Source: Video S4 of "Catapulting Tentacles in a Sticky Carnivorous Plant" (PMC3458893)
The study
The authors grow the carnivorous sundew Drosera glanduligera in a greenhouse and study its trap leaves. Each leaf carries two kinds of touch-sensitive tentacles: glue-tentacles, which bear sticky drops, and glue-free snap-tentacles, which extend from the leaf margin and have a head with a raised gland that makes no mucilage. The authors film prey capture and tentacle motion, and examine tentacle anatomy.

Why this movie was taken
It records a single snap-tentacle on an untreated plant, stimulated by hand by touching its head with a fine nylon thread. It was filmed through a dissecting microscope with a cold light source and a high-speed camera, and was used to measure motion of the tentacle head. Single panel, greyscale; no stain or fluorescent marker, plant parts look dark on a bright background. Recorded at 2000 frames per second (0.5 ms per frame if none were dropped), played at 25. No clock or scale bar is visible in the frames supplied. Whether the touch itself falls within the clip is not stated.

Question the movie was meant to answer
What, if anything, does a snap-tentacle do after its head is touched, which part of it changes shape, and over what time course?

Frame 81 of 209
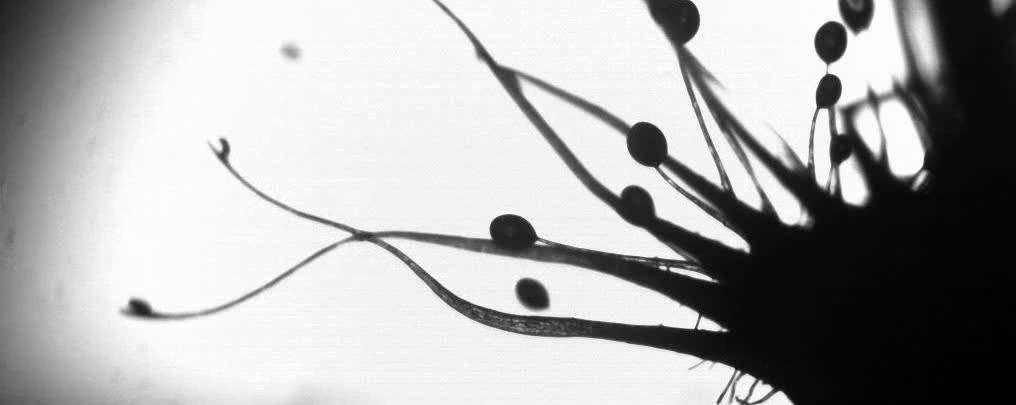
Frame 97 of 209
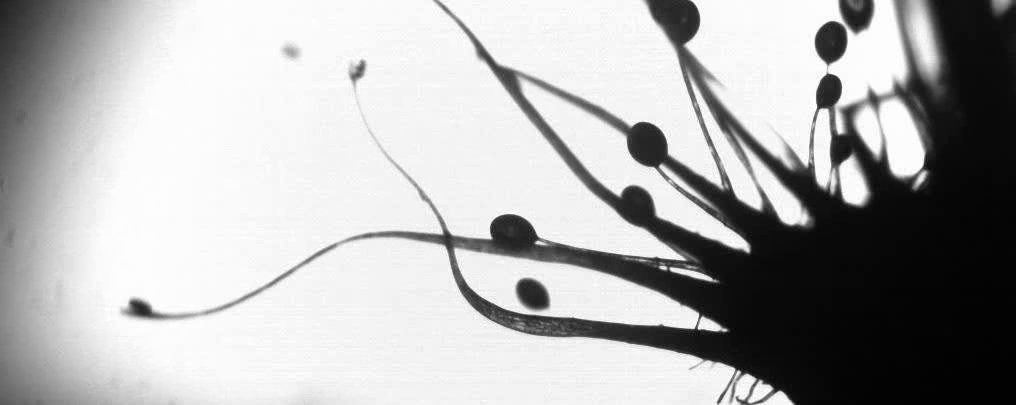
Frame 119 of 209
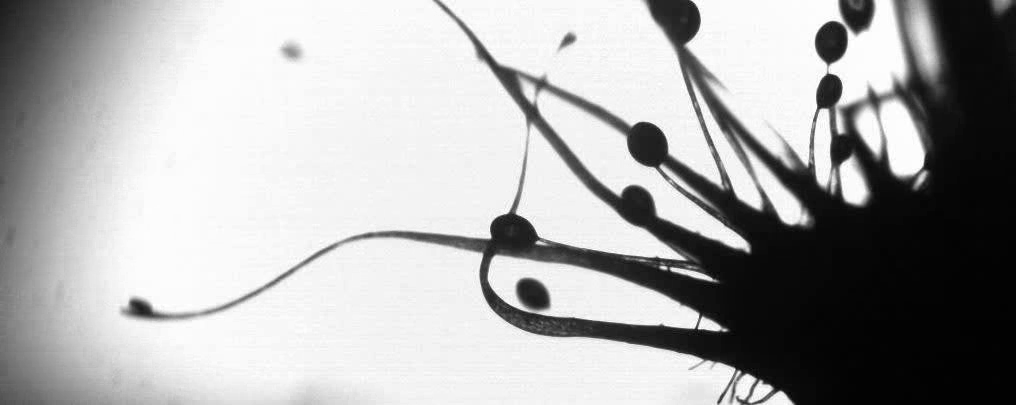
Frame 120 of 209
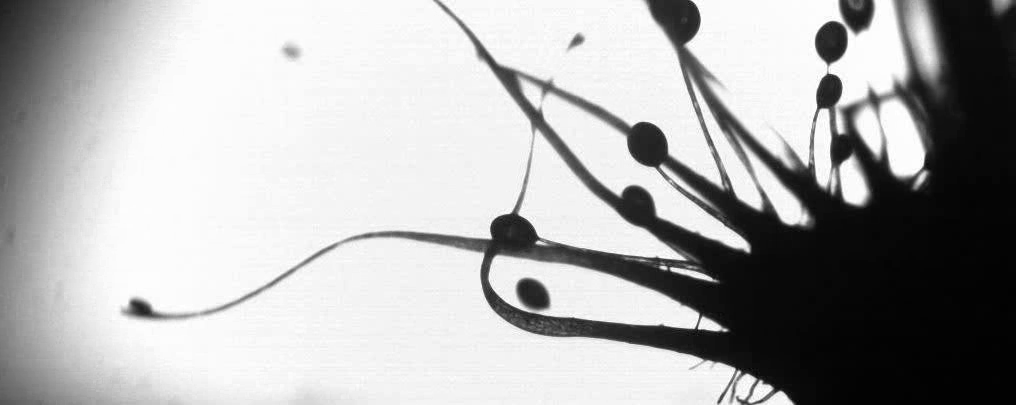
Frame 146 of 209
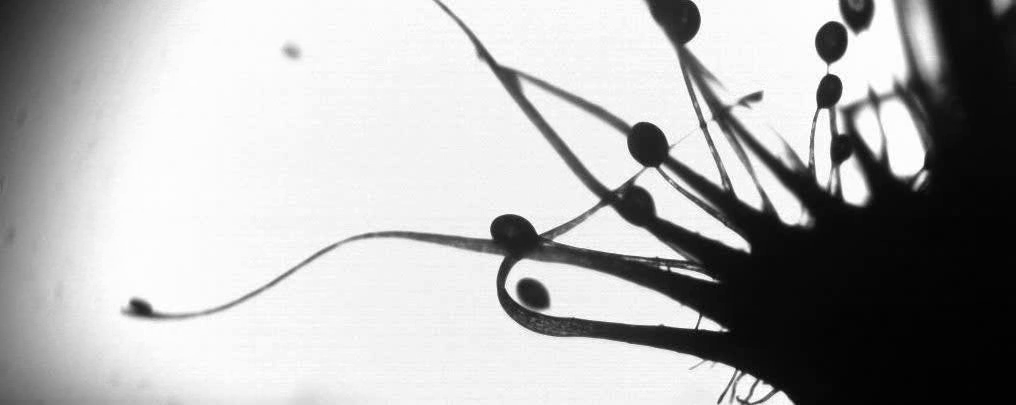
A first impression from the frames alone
The lever shortens in projection and then lengthens again, so part of the mid-stroke speed peak may be geometric. The apparent hinge-to-head distance shrinks to roughly 60% of its starting value near frames 97-119, then recovers to about 80% by frames 155-173 (estimated by eye). The thin stalk fades near upright and becomes visible again later. A lever turning about one fixed axis tilted to the line of sight would do this: in plane at the start, out of plane at mid-swing, back in plane when folded. It needs no twist. For a tilt near 40 degrees, projection alone makes the apparent turning rate about 0.77 times the true rate at the ends and about 1.3 times at upright. The reported rise to 4 degrees per ms and later fall may therefore partly be projection, and true mid-stroke bending could be nearer constant. This changes how 'acceleration then decline' should be read as drive. It cannot explain the much larger early build-up.

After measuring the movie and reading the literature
Camera angle distorts the sundew catapult's measured motion
In the one sundew tentacle measured, the flicking arm swings in a plane tilted about 44 degrees to the image, so it seems to shrink and regrow and its mid-swing turning looks more sharply peaked than it probably was, although the fast build-up and later slowing remain.

What cannot be settled comes first: only one stroke of one tentacle could be measured, with one camera, and late in that stroke the simplest model fails.

A sundew snap-tentacle has a bending hinge and a long, fairly stiff stalk that acts as a catapult arm. Here the arm appears to shrink as it stands up and to grow again as it folds over the leaf. I traced its midline. From mid-hinge to head its on-screen length is steady to 0.3% before the stroke, falls to 0.78 near frames 103-109 and returns to 0.94 by frame 169. For the stalk alone the figures are 0.74 and about 1.0. The effect is real; the first reader's 60% and 80% were off.

Bending within the image plane cannot shorten a traced length, so the arm leaves that plane. One tilt, about 44 degrees, brings the length back to constant within about 1%. Three separate parts of the stroke give the same tilt, and synthetic arms with known tilts were recovered. Stalk shape and head appearance also agree until about frame 107.

Later they do not fully agree. The corrected stalk loses much of its S-bend, and the part near the head lags the mid-stalk by 20-30 degrees. The stalk may straighten, or it may roll; this is untested. The first reader's statement that no twist is needed is therefore not established.

What changes? The apparent turning rate peaks at 4.6 degrees per ms at frame 104. Corrected, it stays between about 3.2 and 3.6 from frame 73 to 115, and the mid-stalk alone agrees. Mid-stroke turning is steadier than it looks, but the build-up and the slowing remain.

The paper plots linear head speed, not turning rate. Its maximum would be about 7% higher (6-8% for tilts 42-46 degrees) and would come 1-12 frames earlier depending on smoothing; maximum acceleration would rise by 22-42%. These figures assume that the head lies in the fitted plane. The authors' hydraulic argument rests on the 75 ms duration and is untouched (inference).

Video S5 shows a similar shrinking and return by eye, but focus fade confounds it; S1 and S2 cannot test it. The paper never mentions view angle, though Fig. 3A shows the shortening. A later study of two other sundews already corrects tentacle angles for perspective shortening. What remains new is a correction to one stroke: useful, but not new biology.

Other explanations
1) Lever curving within the image plane: cannot reduce arc length, which falls 22%. As main cause 0.03. A real shape change in addition is likely or at least not excluded (S-bend flattens). 2) Twist, roll or a moving swing plane: against, three windows give one tilt; for, late lag of 20-30 deg, length +2% at 119-139, and a teardrop head after 113 where the model predicts a fork. Blur can hide the thin disc. As main cause of shortening 0.05; as a late addition about 0.4. 3) Focus fade mistaken for shortening: the tracked head sets the end point and is followed through the fade. Under 0.02. 4) Frame faults: periodic compression spikes only, smooth head motion; cannot alter length.

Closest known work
PMC9740574 (opened): snap-tentacles of Drosera allantostigma and D. rotundifolia; says the video is a 2D projection of a 3D movement and uses perspective shortening to recover the true angle. Same: organ, problem, remedy. Differs: other, far slower species, one average rate per movement, no time course. Left as new: only the tilt value and corrected time course for this one D. glanduligera stroke. PMC3458893 (source, opened): same movie, uncorrected. PMC4902084 and PMC9353449 (Venus flytrap) were seen only as search openings.

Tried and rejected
First trace took wrong paths around drops, replaced by a corridor-limited one. Head centring failed near frame 54 and was interpolated. The rate jump at 128-142 is a tracing error. The automatic S5 edge measure followed the hinge edge, not the stalk, and is not used. My earlier wording that the head-speed peak barely moves was too strong: it shifts 1-12 frames earlier, depending on smoothing. The 3-frame shift of peak acceleration is also smoothing-dependent, 0-7 frames. 'No twist is needed' is withdrawn for the late stroke. Angles at frame 167 in a check are wrapped by a full turn and not used. S1 and S2 were rejected as tests. Five literature searches found no correction of this movie. A two-camera test cannot be run here.

